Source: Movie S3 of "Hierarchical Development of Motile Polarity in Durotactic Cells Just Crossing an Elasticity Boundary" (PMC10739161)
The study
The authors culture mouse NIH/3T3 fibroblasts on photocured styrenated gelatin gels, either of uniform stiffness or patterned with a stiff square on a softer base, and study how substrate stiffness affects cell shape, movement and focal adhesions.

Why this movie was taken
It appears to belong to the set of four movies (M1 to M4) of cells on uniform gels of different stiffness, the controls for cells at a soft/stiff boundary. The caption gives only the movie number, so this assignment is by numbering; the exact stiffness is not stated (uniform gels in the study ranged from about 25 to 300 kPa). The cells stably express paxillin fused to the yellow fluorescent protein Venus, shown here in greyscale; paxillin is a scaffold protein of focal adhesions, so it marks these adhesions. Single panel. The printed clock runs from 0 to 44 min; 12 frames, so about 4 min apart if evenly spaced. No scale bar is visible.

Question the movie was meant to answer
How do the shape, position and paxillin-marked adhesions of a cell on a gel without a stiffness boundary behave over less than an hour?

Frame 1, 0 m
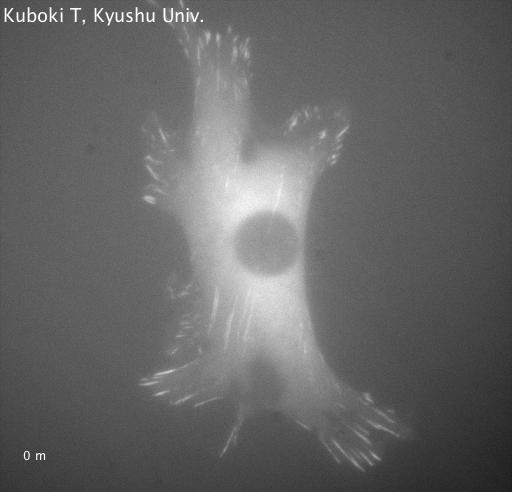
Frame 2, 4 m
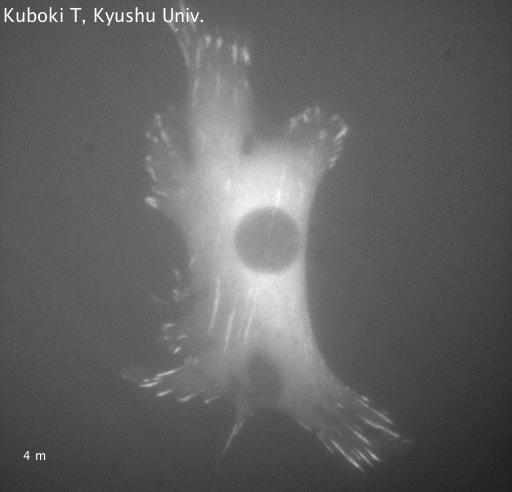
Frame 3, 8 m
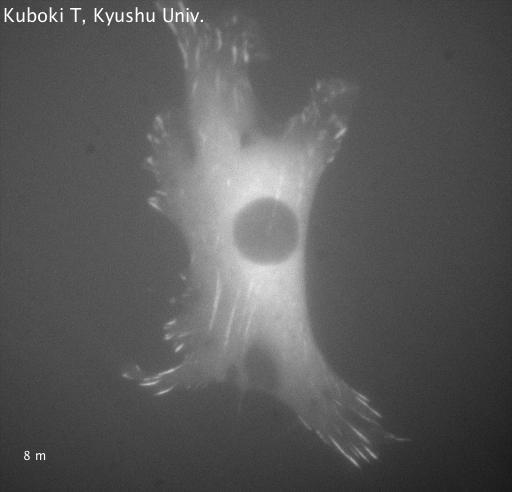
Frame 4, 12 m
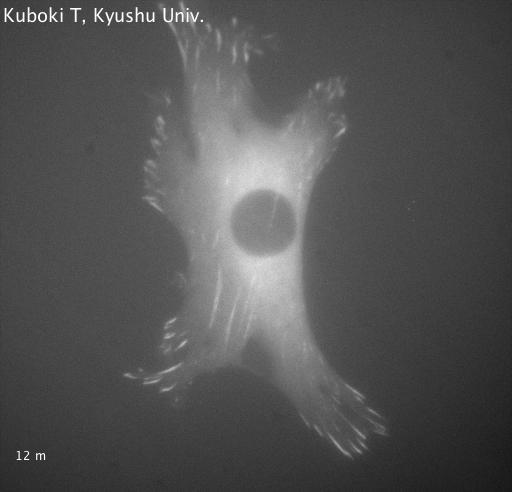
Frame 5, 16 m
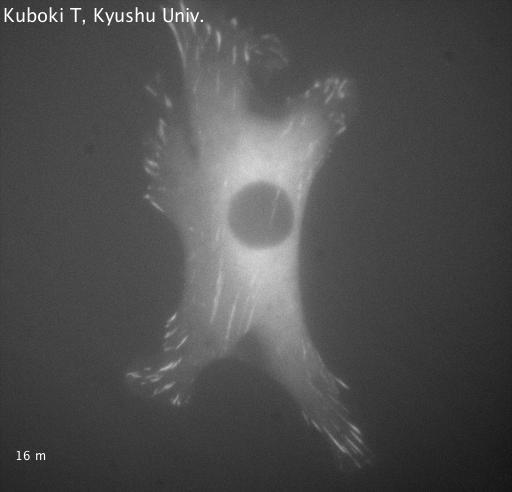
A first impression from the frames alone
Central paxillin streaks already lie along the diagonal that later wins the anchorage exchange. Seen: from 0 m the long streaks beneath the body and the streak at the nucleus lean toward the lobe across the notch at one end and the broad splayed lobe at the other. Those two lobes expand by 44 m, while the tail and arm on the opposite diagonal thin. The body streaks mostly fade only after 32 m, once the outline has begun to match their axis. Established: elongated adhesions usually align with the stress fibres that load them. Inference: the older internal actomyosin axis may act as a memory that biases which corners keep and gain adhesion, so the cell turns its outline onto an existing internal axis instead of following a new front. The notes record the exchange and the streaks but do not connect them. It is one cell, and a lean toward one diagonal could be chance.

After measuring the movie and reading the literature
Inner adhesions pre-align with one cell's later axis
In one fibroblast on a uniform gel, a few long adhesion streaks under the cell body already point, from the first frame, close to the direction the whole outline turns to 40 minutes later, but this was not seen in the other four movies and nothing shows that the streaks steer the turn.

What is missing comes first. The claim that an internal axis steers the cell needs many turning cells, an actin or force signal, and cutting of the central fibres. None can be done here. The test that could be run, the paper's other movies, gave 0 of 4 repeats, one of them in the opposite direction.

A fibroblast holds on through adhesions that usually lie along the contractile fibres pulling on them. In this one cell on a 40 kPa gel (stiffness), four long paxillin streaks beneath the body lie at 79 degrees at the start and drift only to about 72. The outline's long axis turns from 103 to 75 degrees over 44 minutes. The streaks thus keep nearly one direction and the outline turns onto it. That part is seen, and edge cropping and drift do not explain it.

The stronger wording fails. The streaks lie between the two diagonals (111 and 64), nearer the winner, and other inner streaks fan with their own sector. The arm does not lose adhesion; the tail does, while two lobes grow.

How large is the lead? It is 24 degrees against the whole outline, 16 against the body midline, and 11 once the tail lobe is removed. So the large tail accounts for about half. Near the streaks the outline's local axis is already 82-90 degrees at 0 min. But from 12 to 28 min the local axis swings far away while the streaks stay put, which goes against a simple rule that streaks follow present local shape. My best reading, an inference, is that they are long-lived adhesions recording the fibre direction when they formed, and that the global axis came back as the tail shrank. Chance and after-the-fact choice of streaks are close behind.

The other cells do not help. At 120 kPa the outline moves away from the streaks and the streaks move toward the outline (cell cut by frame). At 4 kPa the axis turns about 90 degrees with almost no inner streaks. At 15 kPa there is no net turn, and the boundary cell could not be measured well. Each is a single cell at a different stiffness.

The paper plots this cell's contours (Fig. S3a) and calls such cells non-directional. Its Discussion already cites work in which adhesion alignment precedes elongation. What remains new is one case, in a cell that was already elongated. A fair next test is streak angle against later outline axis in many turning cells, with tail-free axis and local shape as controls.

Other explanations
1. Coincidence, plus choosing the streak subset afterwards (about 30%). For: 1 cell, 4 streaks, other inner streaks do not point that way. Streaks usually lie near the long axis, so a match on the winning side is not rare (my estimate one in eight or more). Against: four streaks and the nucleus streak agree within a few degrees.
2. Internal axis as memory that biases which corners win (about 12%). For: lead of 11-24 deg, final match within 4 deg, streak angle steady while local shape swings. Against: S4 goes the other way, S1 turns without streaks, streaks also drift about 7 deg, 0 of 4 repeats, no causal test.
3. Relic of an earlier outline axis to which the cell returns (about 10%). Nothing before 0 min is seen; cannot be run.
4. Segmentation, cropping or drift (about 3%). Against: thresholds, top-edge cropping and fixed streak position.

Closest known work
PMC10739161 (source, opened) is nearest: it quotes that adhesion alignment precedes cell elongation and may direct polarization. Same: adhesions first, shape later. Differs: first polarization, not the turn of an already long cell. The cited 2011 paper was not found in the open collection and not read.
PMC4796868 (passages read): YFP-paxillin fibroblasts; ventral stress fibres along the major axis; edge protrusions predict short-term movement. Same marker; favours a front-led turn; no streak lead tested in what I read.
PMC5394287 (passages read): on aligned patterns, aligned adhesions last and off-axis protrusions retract. Same selection idea, but an outside cue.
PMC11743931 (passage read): model in which adhesions are stabilised along matrix fibres.
Left as new: only one described case of central adhesions leading a re-orientation on a uniform gel.

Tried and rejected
First inner-streak mean (95 deg) was contaminated by long false lines; redone with length limits and in a fixed region with structure tensor. My first claim that local shape explains the streak angle was tested at a fixed centre and only partly held: good at 0-4 min, bad from 12 to 28 min; it is lowered from 60% to 45%. Tail removal tested: explains about half the lead. Frame-edge cropping and drift rejected. S1 haloed mask redone tight. S5 measured but not usable. Cannot be run: actin, force, fibre cutting, more cells at 40 kPa, time before 0 min.

